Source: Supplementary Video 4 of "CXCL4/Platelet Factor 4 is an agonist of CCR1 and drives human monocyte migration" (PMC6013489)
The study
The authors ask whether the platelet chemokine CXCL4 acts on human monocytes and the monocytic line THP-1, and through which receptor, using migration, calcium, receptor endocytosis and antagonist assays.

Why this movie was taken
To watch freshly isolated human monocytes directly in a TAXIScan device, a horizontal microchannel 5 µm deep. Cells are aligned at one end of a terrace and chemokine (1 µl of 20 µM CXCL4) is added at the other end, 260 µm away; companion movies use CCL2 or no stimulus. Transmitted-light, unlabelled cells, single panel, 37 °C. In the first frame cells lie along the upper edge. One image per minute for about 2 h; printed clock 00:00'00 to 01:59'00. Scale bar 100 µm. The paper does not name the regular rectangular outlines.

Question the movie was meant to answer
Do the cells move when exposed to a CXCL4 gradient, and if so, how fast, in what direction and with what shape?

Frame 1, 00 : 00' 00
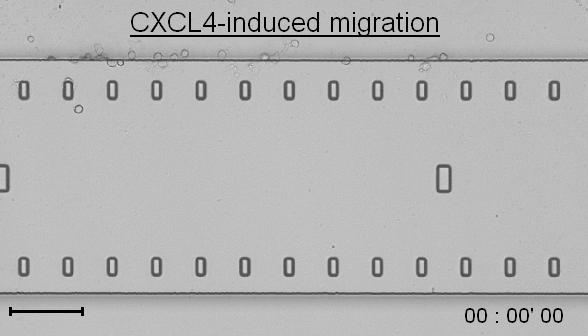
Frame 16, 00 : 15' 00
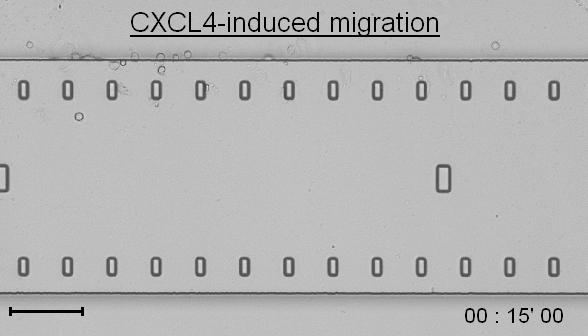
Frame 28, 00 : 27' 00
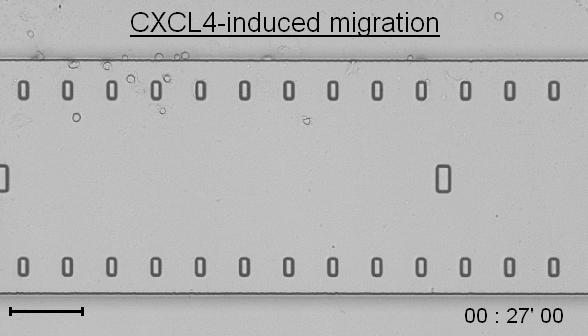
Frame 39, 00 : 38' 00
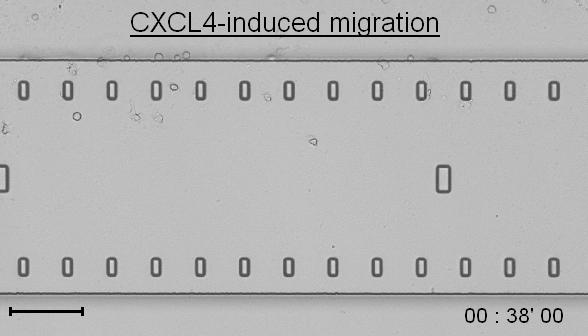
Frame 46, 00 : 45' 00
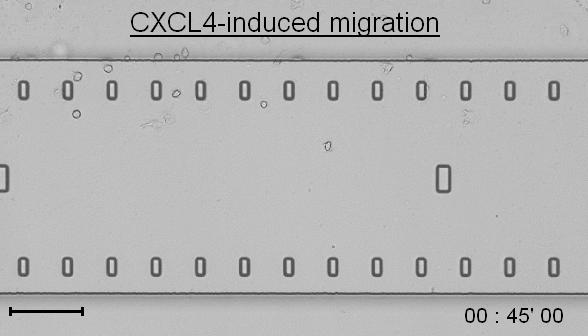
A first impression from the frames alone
Slow, one-by-one recruitment still running at two hours instead of a wave of responders. Seen: few cells are beyond the first row in the first half hour, cells then enter singly, and newcomers still squeeze in near frames 79 and 115. The earlier comparison gave about seventeen motile cells beyond the first row here versus about five without stimulus, and early entry with CCL2. Known: a small protein can diffuse a few hundred micrometres in tens of minutes or less, so arrival alone may not explain the spread of entry times. Inference: CXCL4 may act slowly, by priming adhesion or motility, by binding surface glycosaminoglycans, or by inducing monocytes to secrete a second attractant. Unequal cell readiness or slow gradient formation are simpler options.

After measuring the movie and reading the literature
Monocytes enter a CXCL4 channel one by one
Human monocytes facing CXCL4 trickled into a thin channel over two hours instead of starting together, and six of nine late entrants could clearly be seen crawling up from the loading side shortly before they went in.

What could not be tested comes first: there is one monocyte CXCL4 clip, no labelled gradient, no matched loading and no receptor or secretion block. The cause of the slow entry is therefore open.

The trickle itself is real. Monocytes pass the first pillar row from about frame 15 to about frame 117 without a burst; a strip detector placed about a quarter of 12-13 passages in the first half hour. The recording is steady.

Late entrants mostly come from outside. Of about nine appearances under the edge after frame 44, six were clearly visible on the loading side before crossing, one was ambiguous and two could not be traced. The newcomers singled out by the first reader crossed at frames 77 and 111 after such an approach. This is not the whole story: one of the six hung outside for about ten minutes, a companion of another turned back, and several left-side entrants before frame 44 seem to have left a clump that had been at the edge from the start. At least four round cells stayed parked at the edge throughout, but they may be inert, so they say little against slow priming. After crossing, cells also loitered for 10-30 minutes, one for more than an hour, before the pillars.

Other clips narrow the causes. THP-1 cells with CXCL4 surge in during the first twenty frames, so CXCL4 can act quickly in such a device, at least on that line. Monocytes with CCL2 start as an early wave, with a few late arrivals; the formal timing difference from CXCL4 is weak (p 0.04-0.20). Unstimulated monocytes pass rarely, staggered and mostly late, without a detectable difference from CXCL4 (p 0.28-0.91), but only 6-7 detections, some not cells, were available.

I favour late arrival from the loading side plus unsynchronised crawling, with CXCL4 giving direction, at about even odds. The paper's Fig. 9 fits: CXCL4 raises directionality but not speed over no stimulus. Unequal readiness, slow priming and slow gradient remain possible.

Figs 8-10 plot pooled tracks, speed, direction and total distance, not entry times; Supplementary Fig. 2 states that only cells past the pillars were analysed. File labels are offset by one, so this is most likely Video 5, and the files numbered Videos 5 and 6 are the same unstimulated clip.

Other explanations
1. Unequal cell readiness, a responsive minority. About 20%, and it can act together with the above. For: parked non-entrants beside entrants, waiting cells in the left clump. Against: late entrants seen had arrived late.
2. Slow priming of monocytes by CXCL4 or a secreted second attractant. About 15%. For: passage keeps accumulating; CCL2 gives a wave; early left-side entrants waited at the edge. Against: 6 of 9 late entrants had only just come up, and unstimulated passages are similarly late (low power). The parked cells are weak evidence since they may be inert, and cells could be primed on the loading side.
3. Slow CXCL4 gradient. About 12%. Against: THP-1 cells with CXCL4 pass the pillars by about f4-20 in the same kind of device; different cell type, and gradient not imaged here.
4. Tracking, focus or drift artefact. Below 3%.

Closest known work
Nearest opened: PMC6013489 (source, passages): same clip and device; number, track length, velocity, directionality. Left as new: only the entry timing and the loading-side origin of late entrants, in one clip. PMC6036231 (passages opened): same assay, monocytes and THP-1 with CXCL17 and CCL2, pooled 1 h tracks; no entry-time distribution in the passages read. PMC5374612 (passages opened): EZ-TAXIScan on cancer cells; stable gradient and cell alignment; different cells and attractant. PMC3355119 (search result only): monocyte chemotaxis to CCL2. PMC5507070 (search result only): temporal dynamics of neutrophil recruitment. Searches in checks returned no report of staggered CXCL4 entry; they cover open titles and abstracts only.

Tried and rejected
Blob counters beyond the pillars: rejected, overlays showed missed pale cells and marked dust or pillars. Automatic linking: fragmented, overview only. Row kymograph: saturated. Onset detector: finds the visible early waves in the CCL2 and THP-1 clips (positive control) but gives spurious late onsets in CCL2 where slow cells enter the median background, so CXCL4 versus CCL2 is weak (p 0.11, 0.20, 0.04 at three thresholds); versus THP-1 p 0.03, 0.02, 0.005; versus unstimulated 0.91, 0.28, 0.75. My earlier statement that all seven late entrants were seen outside first was too wide: 6 of 9 are clear. The reader's seventeen versus five count was not reproduced automatically; by eye frame 120 is roughly compatible.

